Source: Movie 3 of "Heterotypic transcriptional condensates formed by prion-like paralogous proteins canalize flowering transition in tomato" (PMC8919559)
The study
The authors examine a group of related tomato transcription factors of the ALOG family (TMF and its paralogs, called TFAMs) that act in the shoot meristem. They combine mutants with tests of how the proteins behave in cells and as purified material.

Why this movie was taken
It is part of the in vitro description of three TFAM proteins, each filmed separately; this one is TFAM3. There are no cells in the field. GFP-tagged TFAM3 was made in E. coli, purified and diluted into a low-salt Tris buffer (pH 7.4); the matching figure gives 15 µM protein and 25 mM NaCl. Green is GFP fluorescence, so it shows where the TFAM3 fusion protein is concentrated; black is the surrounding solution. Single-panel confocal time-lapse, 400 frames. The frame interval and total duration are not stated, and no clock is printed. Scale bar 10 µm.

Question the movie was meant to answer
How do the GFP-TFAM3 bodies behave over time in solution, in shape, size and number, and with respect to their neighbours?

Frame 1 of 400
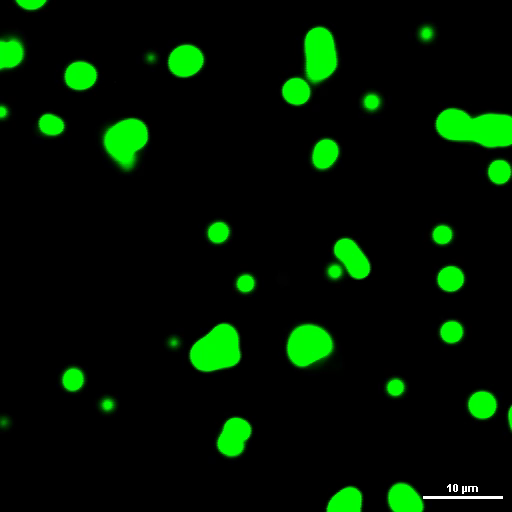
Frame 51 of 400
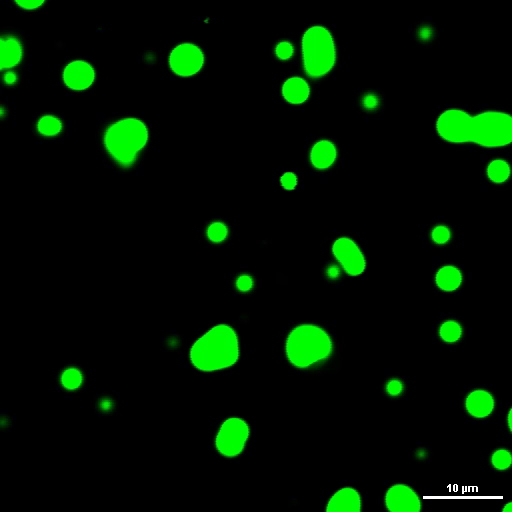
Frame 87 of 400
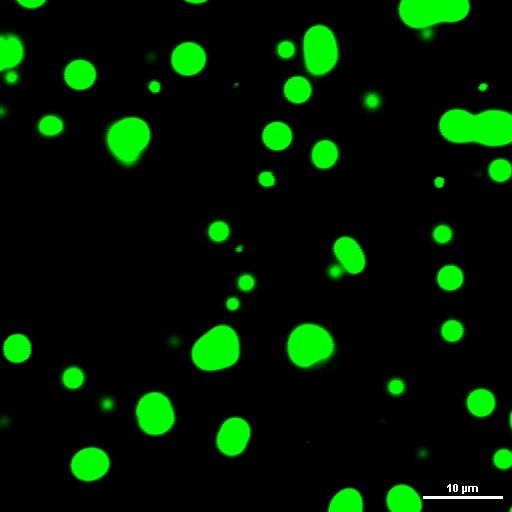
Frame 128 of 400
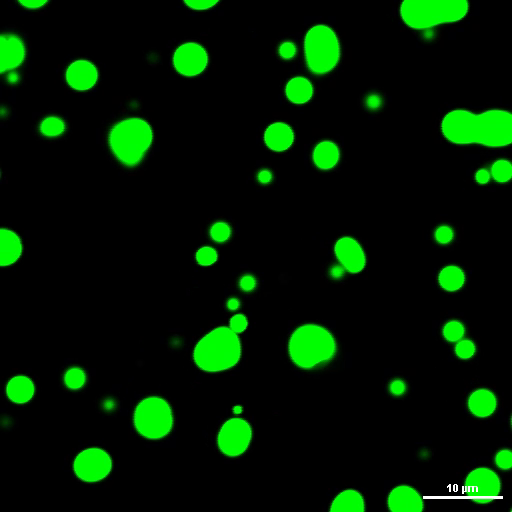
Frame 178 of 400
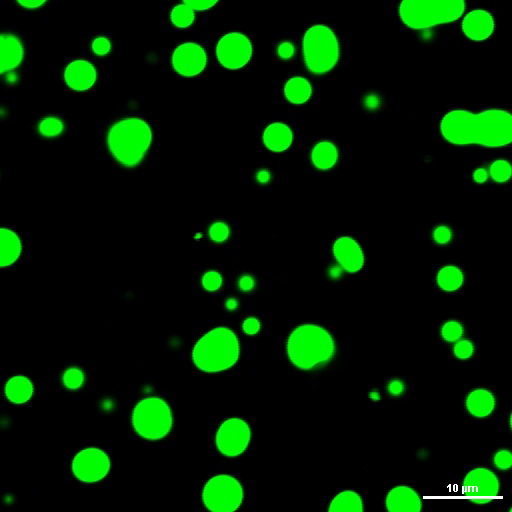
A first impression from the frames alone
Two classes of contact: fusions begun earlier keep relaxing, while contacts made in view never start to fuse. Seen: the largest bodies at frame 1 are two-lobed, rod-like, pear-shaped or tapered and partly round up. The top-edge pair arrives already joined around frames 58 to 69. Most later arrivals of 4 to 5 µm are round, and pairs that form in view keep constant narrow bridges. Inference: the starting step of fusion (film rupture) and the later flow may be governed separately, so the droplets can flow once joined but rarely join. Fusion may have needed young droplets, or the forced collisions of mixing and pipetting. A simple liquid or simple solid label fits neither half of the behaviour.

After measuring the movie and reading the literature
Touching tomato-protein droplets seen not to merge
In the movie offered as evidence that TFAM3 droplets fuse, 9 of 10 bodies already non-round when first seen became rounder and mostly stalled partway, while 0 of 5 measured pairs that met on camera merged, including what appears to be the paper's own example of fusion.

The test that would separate 'cannot start fusing' from 'has aged' is missing: a pair with proven contact formed while neighbours still flow. I have none. What follows is narrower than the first reader's claim.

Movie 3 is offered as evidence that TFAM3 droplets fuse. Of ten bodies already non-round when first seen, nine became rounder. Rod 8 went from aspect ratio 1.73 to 1.28 and two-lobed body 65 from 1.46 to 1.12. Both measured necks widened. The top-edge body came into focus already joined. Small body 20 went the other way. Only three of the ten are plainly two-lobed, so past fusion is inferred for the rest. Rounding then faded: in five of six larger bodies the late rate was a fifth or less of the first rate; body 65 kept about a third. None ended fully round, so 'keep relaxing' is true mainly of the first half.

Contacts made on camera behaved differently. None of five bridged pairs merged, and spacing held within about 0.6 px in the four that could be tracked, while control 21-22 closed by 7 px. Two of the five fit as touching, two fit with a gap near 0.2 µm, one was not fitted. One unbridged pair, 58-64, crept together by about 0.8 px. I did not search every body for mergers.

The source paper says the droplets 'rapidly fuse by necking and relaxation'. Its TFAM3 panels end at contact. By eye they are frames 207-213 of this movie, implying 3 s per frame; that pair stays two-lobed for about nine more minutes. Fig. 4H shows that large bodies do form in other conditions, so this is no general failure to fuse.

Ageing is the likeliest cause, but it is inferred. In its favour are the slowing, weak recovery after bleaching (Fig. 4L), and static irregular bodies and dark bleached holes in Movie 6. Against ageing alone, bodies at frames 90-140 still relaxed at 0.42-0.95 of their first rate while pairs formed then did not widen. Yet contact is unproven in those pairs, and the two touching pairs formed late, when arrest alone could explain them. Adhesion to glass also remains possible.

The contrast repeats in none of three movies opened; Movie 6 shows only the arrested half. The nearest opened paper, PMC8924231, already explains by simulation how maturation racing coalescence sets condensate shape. New here is an experimental TFAM3 case and a caution about one published fusion example.

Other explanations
1. Separate fusion-starting barrier (surface skin, or charged film at 25 mM NaCl): about 12% as main cause, about 25% as a contributor alongside ageing. For: constant bridges from frame 108 while older bodies flow. Against: 0 pairs have both proven contact and an onset during strong flow; no surface signal can be read in saturated images.

2. No true contact (different heights, adhesion to glass, blur bridge): about 40% for 48-52 and 29-30; unresolved for 4-top; less likely for 59-63 and 72-76, though one saturated plane cannot exclude it.

3. Plateau shapes set by pinning to the coverslip: about 20%. For: bodies are stationary in the imaged plane. Against: round arrivals keep near-constant area (39: 778 to 794 px; 58: 708 to 717; 64: 1085 to 1100). Counter-examples: 50 (793 to 897) and 23 (514 to 698) grow in section, part of it landing or edge effects.

4. Frame-1 bodies were solid irregular aggregates: about 5%. Against: 9 of 10 rounded and 2 of 2 necks filled. Only 3 of 10 show two lobes, so a droplet-fusion origin is not proven for the rest.

5. Focus change imitating rounding: under 10%. Section area changed in 65 (931 to 1057), 51 (1453 to 1683), 53 (1758 to 1600) and 40 (803 to 681), so part of each shape change is a slice effect; 21-22 kept nearly constant area while its neck widened.

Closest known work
Nearest opened: PMC8924231 (passages; simulation). Same: the race between maturation and coalescence decides whether aged condensates end spherical or aspherical. What is left as new: an experimental TFAM3 case in one field where pre-joined bodies relax then stall while 0 of 5 in-view pairs merge, plus a check on a published fusion example.

PMC11788481 (passages opened; simulation): sticker-spacer condensates become kinetically arrested and do not merge; no comparison with relaxing neighbours.

PMC11288893 (passages opened; FUS): solid surface over liquid bulk, days to months; relevant to the barrier rival only.

Abstracts only: PMC8514506 (shear relaxation governs fusion dynamics) and PMC8316449 (surfactant clients). PMC8919559 is the source paper.

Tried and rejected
Spliced or duplicate frames and drift: rejected. Bridge width alone as proof of joining: rejected, since clipping and blur bridge fitted gaps of about 0.2 µm; centre spacing used as well. Disc fits leave the neck dimmer than modelled in all four pairs, so fitted gaps are approximate.

Inconclusive: size scaling (tau0/radius 33-72 frames/µm); late rates of small bodies 25, 12 and 13 (noise, including negative values); body 61 (1.12 to 1.06, poor fit); whether late-landing joined bodies relax on their own clock.

Failed as measures: far-side circle fit on body 65 (sd 5.4 px late); tip-to-tip for 29-30 (other bodies intrude); spacing for 4-top (partner cut by the frame edge). 59-63 lengthened tip-to-tip by about 1 px rather than shortening. Pairs 58-51 and 58-64 rejected as contacts (no bridge at threshold), though 58-64 crept together by about 0.8 px. The neck prediction is order-of-magnitude only. A first version of the shape script crashed and was replaced by a check.

